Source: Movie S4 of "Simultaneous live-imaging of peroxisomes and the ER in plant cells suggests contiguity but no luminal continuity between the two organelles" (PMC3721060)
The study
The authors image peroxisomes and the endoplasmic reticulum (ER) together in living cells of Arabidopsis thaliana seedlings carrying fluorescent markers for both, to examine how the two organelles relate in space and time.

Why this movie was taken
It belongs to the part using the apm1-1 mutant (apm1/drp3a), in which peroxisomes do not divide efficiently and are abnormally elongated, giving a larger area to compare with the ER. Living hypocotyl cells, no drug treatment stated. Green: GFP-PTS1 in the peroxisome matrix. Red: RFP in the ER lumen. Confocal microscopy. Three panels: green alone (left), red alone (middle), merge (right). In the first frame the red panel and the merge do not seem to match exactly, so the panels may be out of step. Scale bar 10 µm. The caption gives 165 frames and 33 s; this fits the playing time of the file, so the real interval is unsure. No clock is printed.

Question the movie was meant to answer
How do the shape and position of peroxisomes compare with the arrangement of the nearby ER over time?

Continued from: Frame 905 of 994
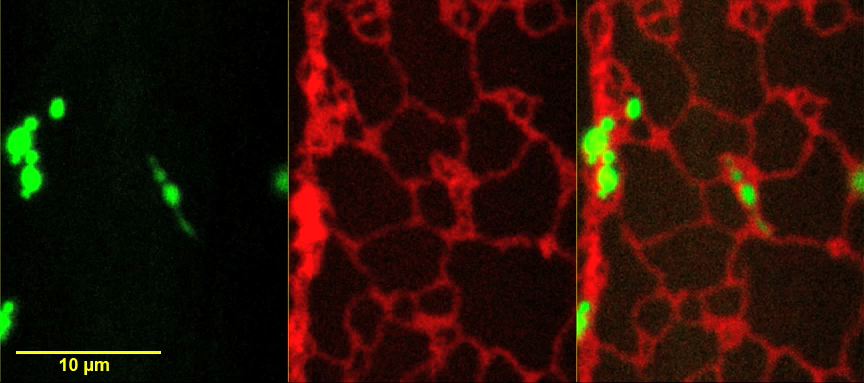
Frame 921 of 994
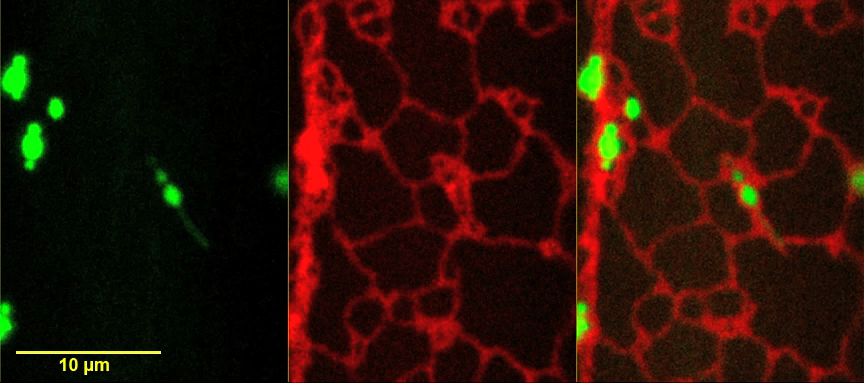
The large cluster splits into two groups that move at different speeds, so my reading of the bridging bead as a sign of one undivided peroxisome is weakened. GFP-PTS1 shows the front swelling advancing about 4.5 µm, past the round peroxisome, but the rear one only about 2 µm. The bead stays with the rear group, leaving about 1.5 µm with no visible matrix. These were probably neighbours crowded in file, although a matrix-poor bridge or recent division remains possible. In the merge, dense ER signal accompanies each group, as carried ER or GFP spill-over, while the round peroxisome stays in its ER pocket.

The central peroxisome's thread lengthens by about 1 µm, smooths and dims, probably because the matrix spreads along a thinner tubule. Its body stays put. The tip now crosses the next ER tubule, and in the merge a short, blind-ended ER spur emerges at the same place, with the thread lying in it and the two tips nearly level. Peroxisome and ER therefore extend together here, which argues against a fixed tip tether and favours either contact between them or pull along one actin bundle.

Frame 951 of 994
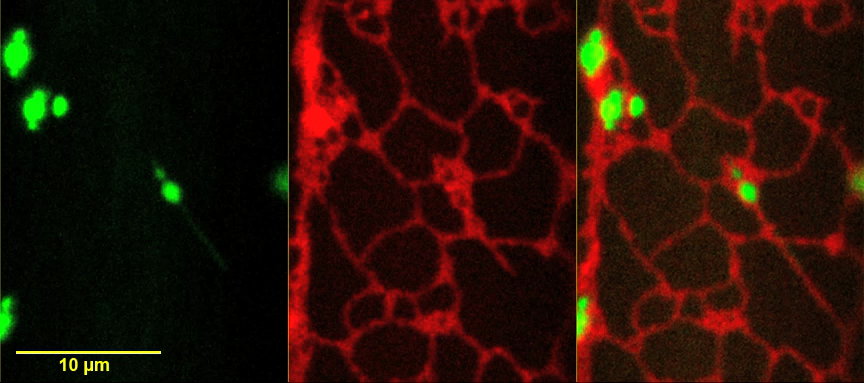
An ER tubule grows right across the large mesh, and the central peroxisome's thread lengthens along the same line behind it. GFP-PTS1 shows the thread lengthening by about 2 µm, straightening and dimming as matrix probably spreads along a thinner tube, while the body stays in its ER patch. In the merge, where both signals belong to the same moment, the blind-ended ER tubule first runs about 1.5 µm beyond the thread's tip; in the next image it reaches and apparently joins the mesh's far side, several micrometres ahead. The separate ER panel is one image behind, which makes the two tips look level. The ER leads, so the thread is not drawing it out; myosin probably extends the tubule and RHD3-type fusion joins it, while the thread follows the ER or the same actin bundle.

At the cell edge, the front swelling moves about 1.8 µm and then stops, while the rear group continues about 2.4 µm, slowing as it draws level with the round peroxisome. That peroxisome shifts only about 0.3 µm. Dense ER signal again sits on the moving groups, so shared flow and GFP spill-over cannot be separated.

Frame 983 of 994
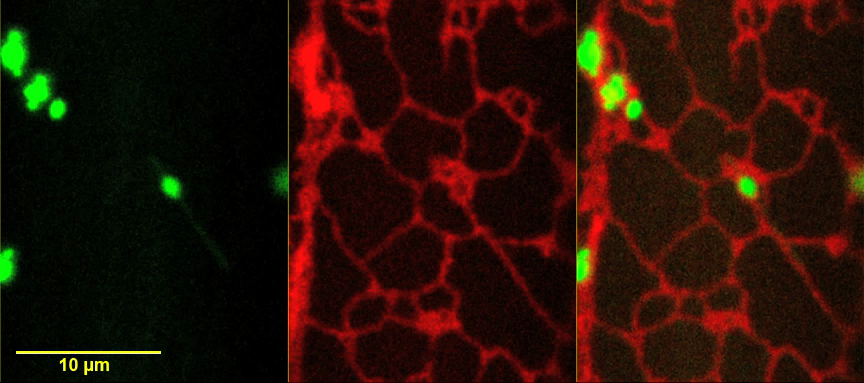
The ER tubule that crossed the large mesh persists as a cross-link, and the central peroxisome's thread stops growing partway along it. The thread's tip stays near the same place while the tubule runs several micrometres beyond it to the mesh's far side, straight and unchanged in course. Since the track is there but the thread does not advance, ER alongside is not enough to drive extension. Myosin pull, limited membrane or resistance at the body could set the limit. The thread keeping to the tubule fits ER guiding the peroxisome's path or a shared actin bundle.

The body shifts about 0.4 µm, and the bead on the opposite arm fades into a thin, smooth thread as matrix probably spreads out or flows back: reversible beading again, not division. The ER patch still surrounds the body, which sits in a dark space within it, and the band beyond slims to a single tubule along the thread.

At the cell edge the rear group slides about 1.2 µm past the nearly fixed round peroxisome, closing the gap to the stalled front swelling. A following peroxisome advances about 3.5 µm, lengthening and then compacting, as if its rear lagged before catching up.

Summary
In this cell, a fairly stable cortical ER net borders streaming strands, and peroxisomes behave differently in each. Times are playing times (about 30 frames per second). The file shows only 67 distinct images, each held about half a second, so the real interval is unsure. By about 3–5 s (frames 95–141), streaming along the cell edge carried a beaded peroxisome at least 11 µm long as one unit, fitting failed division in apm1-1. Its front recoiled by about 9 s (261), and its rear later resumed transport. A round peroxisome slowed beside an ER pocket and then mostly pivoted as others passed. Meanwhile ER polygons closed and cross-links formed by about 3, 16 and 23 s (95, 485, 695).

The central peroxisome lost its extension by about 4 s (125) and stayed lobed on its ER patch. By about 28 s (831) both had stretched along one line; the peroxisome partly recoiled, then sent out a thread along which an ER tubule also grew, ahead of it (921–951). Actomyosin probably drove these movements. No division was clearly seen, though a moving cluster separated at 905–921.

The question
Largely answered for shape and position, not for cause. The ER-only panel runs one image behind, but the merge keeps both signals in step. Peroxisomes stayed close to ER, and the central one matched the ER immediately around it rather than the wider net. It stretched with its patch (831), partly retracted with it (875), and its thread lay along a growing ER tubule (921–983). While it was stretched, ER flanked the thread on both sides and was darkest where its beads and body sat, so the ER probably wraps it. The patch's small gaps are therefore partly the peroxisome's own outline.

The match was selective: cross-links one polygon away formed and closed without reshaping the lobed body (21–95, 395–695). The round peroxisome kept to its ER pocket (395–983), but bright ER signal on it and on the streaming clusters could include GFP spill-over. Without an actin marker or perturbation, attachment cannot be separated from shared actomyosin force.

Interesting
1. The ER tubule led the peroxisome thread on the same line, by about 1.5 µm and then by several micrometres (935–983). ER may guide peroxisome extension, or both may follow one actin bundle. The order is clear in the merge, its cause is not. Test: fast simultaneous imaging with an actin marker, then latrunculin or myosin XI mutants.

2. Beads along undivided peroxisomes smoothed, returned and smoothed again (95–125, 875–983), and ER was dimmest at the beads of the central one. Constriction, or uneven matrix filling, may be reversible when final cutting is impaired, and the surrounding ER may help shape it. Moderately sure; focus could contribute. Test: add a peroxisomal membrane marker, use photobleaching to check matrix continuity, and image DRP3B, PEX11 and the ER membrane at the constrictions.

3. The round peroxisome pivoted but barely advanced as larger ones streamed past (125–185, 905–983). A small ER contact could tether it, or it may lie outside the flow. The behaviour is clear, the tether is a guess. Test: pull it with optical tweezers, with and without actin disruption, and see whether ER follows or it springs back; image the two channels sequentially to exclude spill-over.

